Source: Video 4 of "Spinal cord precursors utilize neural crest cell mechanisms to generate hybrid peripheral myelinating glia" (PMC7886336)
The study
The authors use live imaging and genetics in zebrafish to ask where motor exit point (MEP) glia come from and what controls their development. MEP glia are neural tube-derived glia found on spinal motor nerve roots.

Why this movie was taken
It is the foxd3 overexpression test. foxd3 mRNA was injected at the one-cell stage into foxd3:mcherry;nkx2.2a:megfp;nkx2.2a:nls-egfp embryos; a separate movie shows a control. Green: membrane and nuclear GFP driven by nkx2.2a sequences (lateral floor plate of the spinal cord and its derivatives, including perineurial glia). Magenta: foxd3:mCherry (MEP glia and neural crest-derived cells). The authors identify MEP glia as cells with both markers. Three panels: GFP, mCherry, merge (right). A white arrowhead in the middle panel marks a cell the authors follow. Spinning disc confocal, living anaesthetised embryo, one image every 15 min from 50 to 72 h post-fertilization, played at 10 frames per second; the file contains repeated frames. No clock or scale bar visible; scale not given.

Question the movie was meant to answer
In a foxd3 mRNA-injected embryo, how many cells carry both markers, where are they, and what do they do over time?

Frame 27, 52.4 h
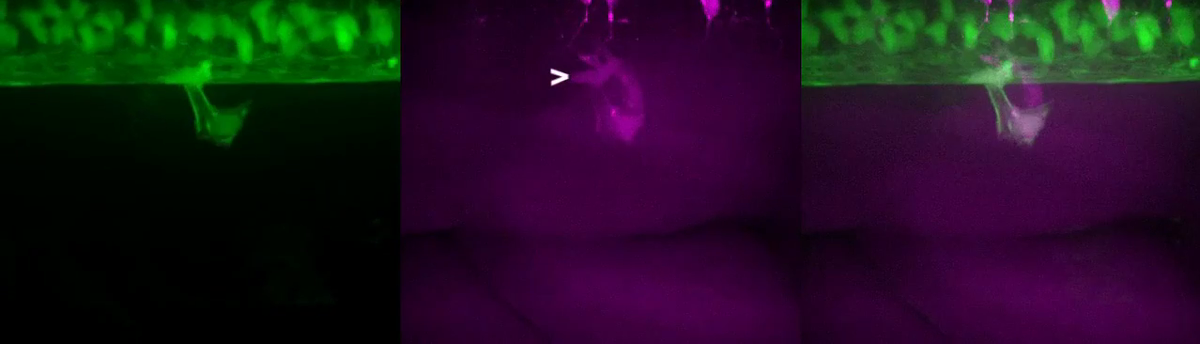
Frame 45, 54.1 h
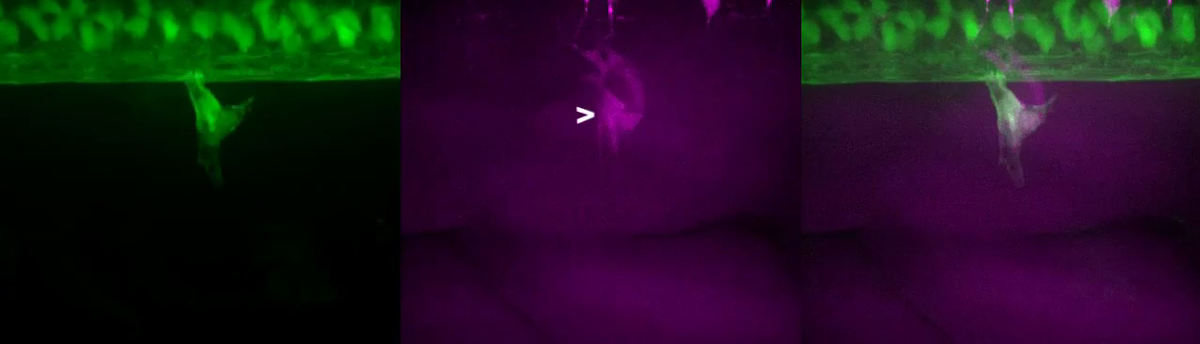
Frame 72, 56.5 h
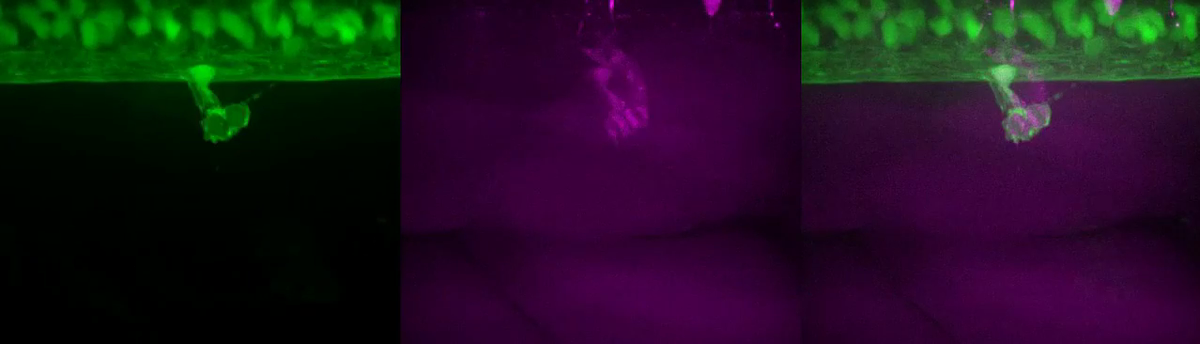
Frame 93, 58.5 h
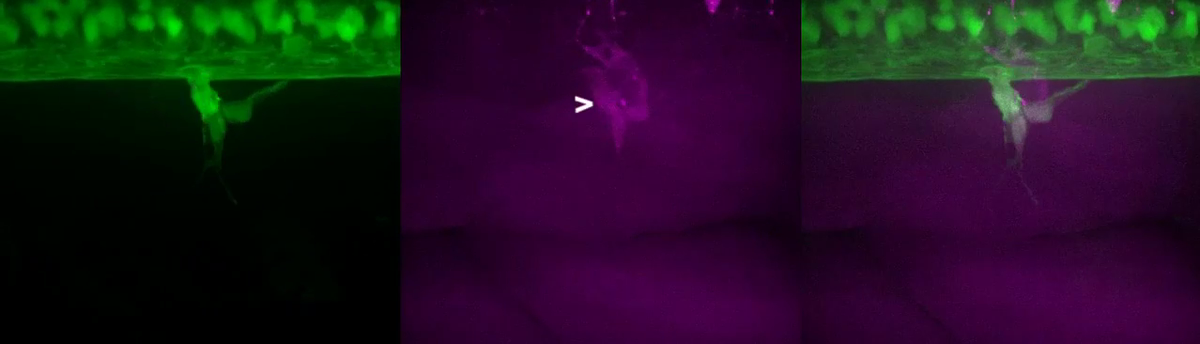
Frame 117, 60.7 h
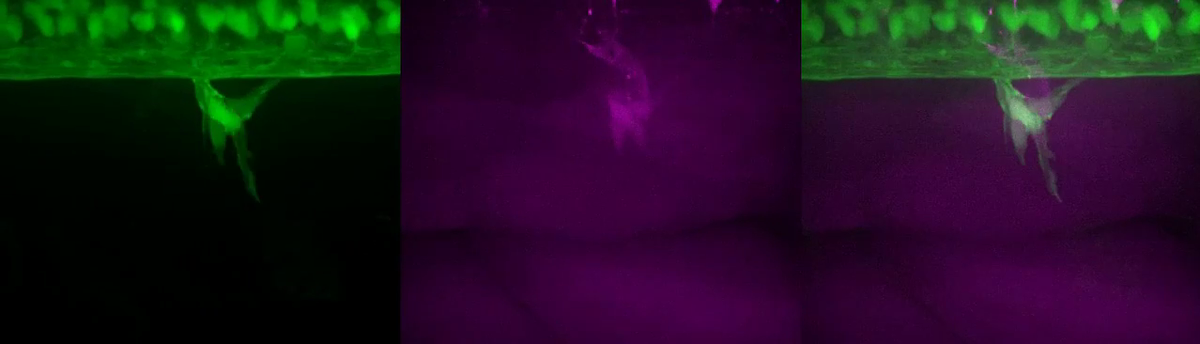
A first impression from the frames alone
Exit from the cord is reversible: the arrowheaded cell returns to the exit point while its neighbour divides, then comes out again. Seen: the GFP-bright body lies outside the cord from about 54 h, sits at or inside the cord edge at 56.3-56.5 h, and is outside again by about 57 h. A foxd3:mCherry patch moves with it. The retreat coincides with mitotic rounding of the outer cell, and the authors' arrowhead is absent in these sampled frames. Inference: the rounding neighbour may push the cell back or release an adhesion it was holding, so commitment to the periphery would be gradual. A swap with another bright cell is possible but less likely, because only one bright body is visible at a time.

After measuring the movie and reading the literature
Exiting glial cell slips back during neighbour's division
In one foxd3-overexpressing zebrafish embryo (1 of 1 such cell filmed), a glial cell body that had been outside the spinal cord for nearly two hours moved back to the cord edge as the cell it touched divided, then came out again; whether the division caused this is untested.

Motor exit point glia are born in the spinal cord, leave through the motor exit point and divide on the root. The authors use this movie to show that after foxd3 mRNA injection an additional cell also leaves. The first reader noticed that this cell seems to go back. It does, once, in the one transiting cell this movie contains.

The tests that would show why are missing: no single-cell label, no depth or cord-boundary marker, one image per 16.5 min, and no block of mitosis. The replicates available count against a general rule, with a return at 1 of 3 divisions beside a neighbour and in 1 of 3 exits examined closely.

What is seen: the bright body sits at the cord edge, then lies outside for eight images (frames 45-66, about 1.9 h). In the next image its centre is 21 px higher, at the cord edge and close to where it started. It stays for two images, straddles the edge at frame 75 and is mostly out by frame 81. The cord shifts by under a pixel per image. An mCherry patch moves with the body. Summed GFP is nearly constant, though it rises 18% as the neighbour's membranes brighten. One travelling cell is far likelier than two swapping. The outer cell it touches is already rounding one image earlier, is a single sphere when the body is back, and is two cells one image later. The body re-emerges as the daughters spread.

What is not shown: 're-entry' is too strong, since the body may lie on the cord edge rather than behind its basement membrane. A neck of membrane crosses the edge throughout, so the cell had not fully left. Cause is untested. The body had already drifted 7 px toward the cord before rounding was visible, which favours coincidence. If the division matters, recoil after a lost anchor fits better than a push, because the rounded cell does not fill the vacated space. Whether foxd3 excess is required is unknown. No other movie opened shows a cell in transit beside a dividing one.

The paper says the cell 'eventually exited'; Figure 3H,I gives only stills and counts. The nearest result I opened is microglia crossing the spinal boundary both ways after injury; at this same exit point, oligodendrocyte progenitor processes, not bodies, retract on contact. What remains new is one glial body returning mid-exit, coincident with a neighbour's division. The next test is fast, sparse-label imaging with a cord-boundary marker, with and without blocking that mitosis.

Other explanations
1. Spontaneous back-and-forth of the cell body, coincidental with mitosis: about 40%. For: one event; cordward drift before rounding (y109 to y102, f48-57); no return at two other divisions. Against: it is the only full excursion in the tracked window (f39-111, about 6.5 h) and spans the rounded to two-daughter stages of the touching cell.
2. Mechanical push by the rounding cell: about 15%. For: contact and timing. Against: gap and displacement mismatch.
3. Swap with a second bright cell: about 8%. For: 16.5 min between images, no single-cell label, 18% rise in summed signal. Against: one large bright body at a time, f75 shows it stretched across the edge, and no second body waiting in the cord at f66 or f81.
4. The bright body is itself dividing then: under 5%. No rim, no daughters.
5. Drift, focus or display artefact: under 2%.
6. A peculiarity of foxd3 excess or of a supernumerary cell: compatible with the main account or with rivals 1-2; untested.

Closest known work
Nearest opened: PMC6402705 (passages). Microglia cross the spinal boundary repeatedly after root injury (average 6.25 crossings); 44% of those that exited go back. Same: a cell body returning across the cord boundary. Differs: immune cells, injury, whole-cell migration; no neighbour's mitosis.

PMC4181976 (passages): at the same exit point OPC processes, not bodies, retract into the cord on contact with MEP glia; MEP glia exit then divide. Differs: cell type, processes only.

PMC10562931 (passages): review stating that return of other ectopically emigrated cells is undocumented in most examples.

PMC6190867 (passages): MEP glia exit then divide; no return in the passages found.

Abstract only, not opened: PMC10104879, mitotic cells reduce matrix adhesion but strengthen cell-cell adhesion, which partly counts against loss of cell-cell adhesion; PMC5505699, mitotic de-adhesion.

PMC7886336 is the source.

Left as new: one MEP glial-like cell body returning to the cord edge during exit, coinciding with a neighbour's division. Searches covered only open papers' titles and abstracts.

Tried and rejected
- Drift, saturation and repeated-frame artefacts: checked and rejected.
- Cell swap: tested by signal conservation; unlikely, not excluded.
- Pushing: disfavoured by gap and displacement, not excluded.
- Other divisions as replicates: 0 of 2 drive a return.
- Automated tracking of Video 7 failed (field drift, arrowheads, cord nuclei); I relied on frames.
- Video 5 has no nuclear GFP, so body position was judged by eye.
- Corrected from my first draft: 'over two hours' outside is about 1.9 h, and the tracked window is 6.5 h, not 18 h.

